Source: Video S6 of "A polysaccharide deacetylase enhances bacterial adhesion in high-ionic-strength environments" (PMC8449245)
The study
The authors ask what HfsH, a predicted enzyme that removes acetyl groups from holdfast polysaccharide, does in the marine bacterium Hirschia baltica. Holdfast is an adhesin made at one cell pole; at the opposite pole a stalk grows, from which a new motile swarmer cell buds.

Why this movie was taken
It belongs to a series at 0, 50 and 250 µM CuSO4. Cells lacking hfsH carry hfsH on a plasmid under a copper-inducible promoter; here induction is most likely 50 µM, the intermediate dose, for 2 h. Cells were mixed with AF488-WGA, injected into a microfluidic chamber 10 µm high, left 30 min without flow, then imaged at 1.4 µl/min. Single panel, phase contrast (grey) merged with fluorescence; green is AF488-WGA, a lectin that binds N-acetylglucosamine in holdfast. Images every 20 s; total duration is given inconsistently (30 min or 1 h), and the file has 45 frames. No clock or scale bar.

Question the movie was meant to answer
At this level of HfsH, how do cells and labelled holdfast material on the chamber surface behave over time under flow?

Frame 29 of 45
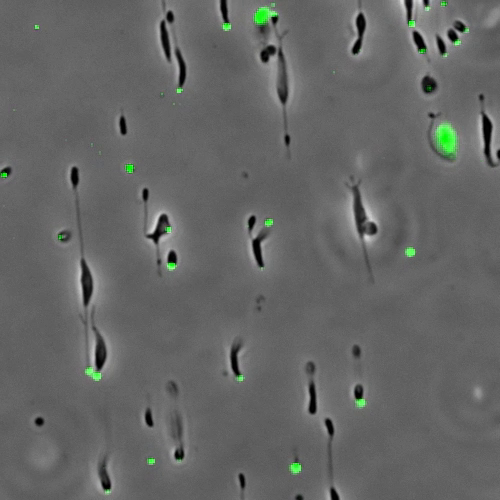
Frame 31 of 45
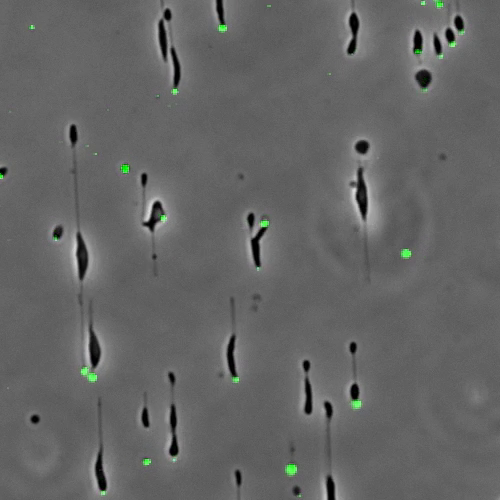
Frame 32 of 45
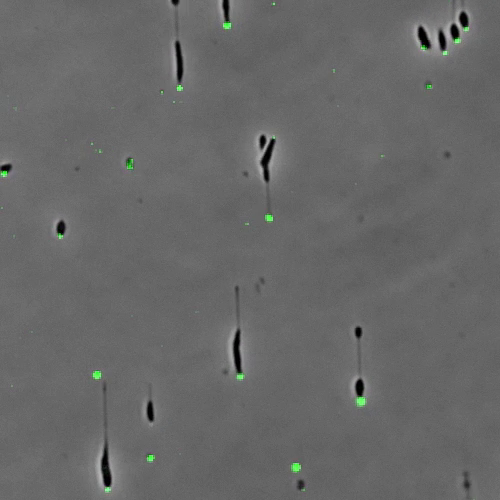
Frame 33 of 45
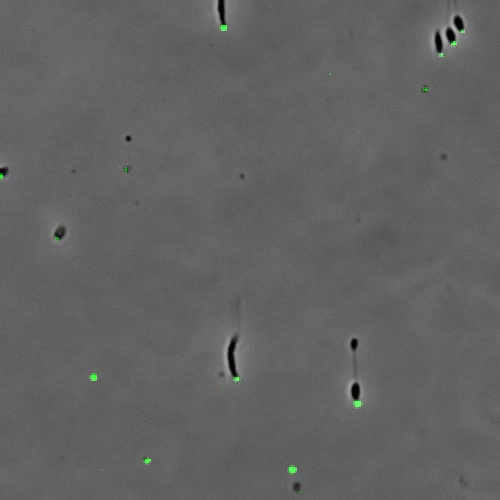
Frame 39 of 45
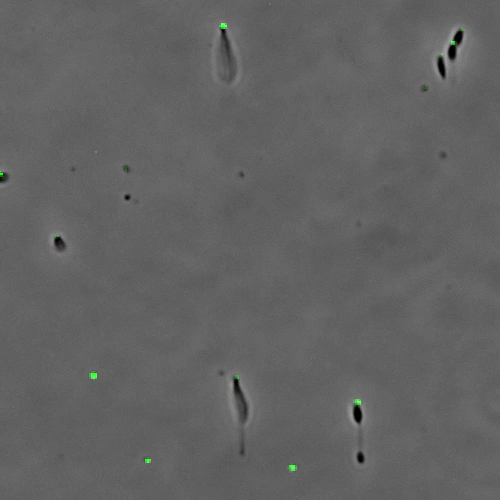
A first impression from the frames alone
A thin strand as long as a good part of the cell appears within 20 s between an arm and its fixed WGA spot. Seen: in frame 31 the short arm ends at the WGA spot. In frame 32 the cell hangs downstream of that spot on a straight, mostly WGA-negative strand that was not visible before, and by frame 33 cell, strand and spot are gone. Growth cannot make a stalk this fast. Inference: force may have pulled an envelope tether from the arm, unfolded a slack stalk hidden along the body, or drawn a weakly labelled polymer from the deposit. The earlier notes favour a stalk-like extension but do not consider tether pulling.

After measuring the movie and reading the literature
Flow pulled a looped bacterial thread straight
When the flow surged, one branched marine bacterium was swept downstream and hung for one frame from its glue spot on a thin unlabelled thread, which had probably been there already as a small slack loop; whether it also stretched is untested.

What this movie cannot tell comes first: there is no membrane label, no focal stack and no frame between 31 and 32. What the strand is made of, and whether it stretched, are untested. The event is one cell in one frame.

That event is real. A branched cell sits for thirty frames beside a bright holdfast spot, its short arm tilted out of focus. In frame 31 the flow evidently rises, because tilted cells across the field become flat and aligned. The arm is now sharp and ends at the spot. One frame later the cell has been thrown end over end and hangs downstream of the spot on a straight strand about 37 pixels long, beside a cell 45 pixels long; by frame 33 all is gone. The strand carries no lectin signal. It is as wide as three stalks in the same frame, but fainter than all three.

The claim that nothing was visible before needs narrowing. In frame 31 a dark arch stands just downstream of the spot; it is absent in frames 20 to 30. I read it as slack being swept out. Its contour, about 26 pixels, would supply most of the length. It touches the compression halo of the spot, so this is inference. The spot also crept about 3 pixels before it was lost, fitting the weak adhesion reported at this dose.

Could the remainder be stretch? Two of two budded cells that could be followed through the surge had a longer stalk in frame 32 and a shorter one after: 31, 42, 34, then 30 to 32 pixels here; 14, 18, 15, 14 in the 0 micromolar movie. A neighbour gained about 26 pixels of strand and 15 of bud stalk in frame 31. Against this, two of two free stalks, hardly loaded, also looked longer; the first cell measured 31 to 32 pixels even while tilted; the second drifted from 9 to 13 before the surge; and the neighbour's strand has a side branch that may be a folded loop. Tilt and slack are not excluded, so stretch is only a lead. A lectin-positive holdfast thread is unlikely because the strand is dark.

Figures 1, 3 and 4 and the passages read describe washed-off holdfasts and lectin-positive threads, not this strand. The nearest paper I opened shows Caulobacter hfsK mutants dangling from elastic, labelled holdfast filaments. What is left as new is a dark, stalk-like thread in Hirschia, seen once. Most probably, at about 65 percent, it is an existing slack process pulled straight.

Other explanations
1. New envelope or membrane tether pulled from the arm, about 15 percent. For: the missing 11 px; 1 neighbour strand from spot to body went from about 70 to about 96 px between f30 and f31 with the body at 43-44 px. Against: the arch; the short arm did not visibly shrink; the neighbour strand carries a side branch that may be a folded hairpin paying out.
2. Stretch of a stalk in addition to unlooping, about 30 percent. For: budded cell F gap 31 px (f31), 42 (f32), 34 (f33), 30-32 (f35-45); mmc6 cell 14, 18, 15, 14 (f31-34), so 2 of 2 stalks that could be followed through the surge lengthened and shortened again; left bud stalk 76 to 91 px, not followable afterwards. Against: cell F already measured 31-32 px while visibly tilted in f24-30, so gap and tilt do not relate simply; the mmc6 gap drifted from 9 (f1) to 12-13 px (f20-30) before the surge; 2 of 2 free stalks, with little end load, were also about 7-10 px longer in f32; the left bud stalk gains a knob in f31 that may mark slack. Each count is tiny.
3. Weakly labelled holdfast polymer, about 12 percent. For: threads are known in hfsH and hfsK mutants. Against: those are WGA-positive; green here is zero beside a bright spot.
4. Another cell or stalk caught on the spot, under 5 percent: part lengths and weak tip match.
5. Artefact of focus, splice or display, about 1 percent for the strand; higher for the arch.
Rival 2 can be true together with the best explanation.

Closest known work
Nearest opened: PMC5362036 (passages). C. crescentus hfsK mutant cells dangle in flow from WGA-positive holdfast filaments that recoil like a rubber band. Same: a cell hanging by a thread from holdfast in flow. Left as new here: the thread is WGA-negative and stalk-like, in H. baltica, n = 1.
PMC10032539 (opened, passages): Trypanosoma cruzi hang on about 40 nm membrane nanotubules that extend reversibly with shear; a eukaryote, tested with membrane dye and flow steps.
PMC6373972 (opened, passages): C. crescentus stalk peptidoglycan has stiffer crosslinks, suggested to resist flow; counts against easy stretching, in another species.
PMC3683016 (abstract only): E. coli type I pili extend and contract under flow.
PMC3879274 (abstract only): filamentous E. coli deformed by flow.
PMC8449245 (source, opened): WGA-positive thread-like holdfast.

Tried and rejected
Splice, duplicate or rescaled frame (rejected). Wrong cell identity (rejected). WGA-labelled strand (green excess zero). Growth (too fast; established knowledge). Strand lying in the focal plane in f20-30 (no dark feature in the box downstream of the spot), but an out-of-focus strand is not excluded. The automatic width profile of the left cell's lower strand failed because of the neighbouring cell, so its length was taken from body ends and deposit. Tilt against stretch could not be tested: no z-stack. Strands in mmc8 could not be measured.

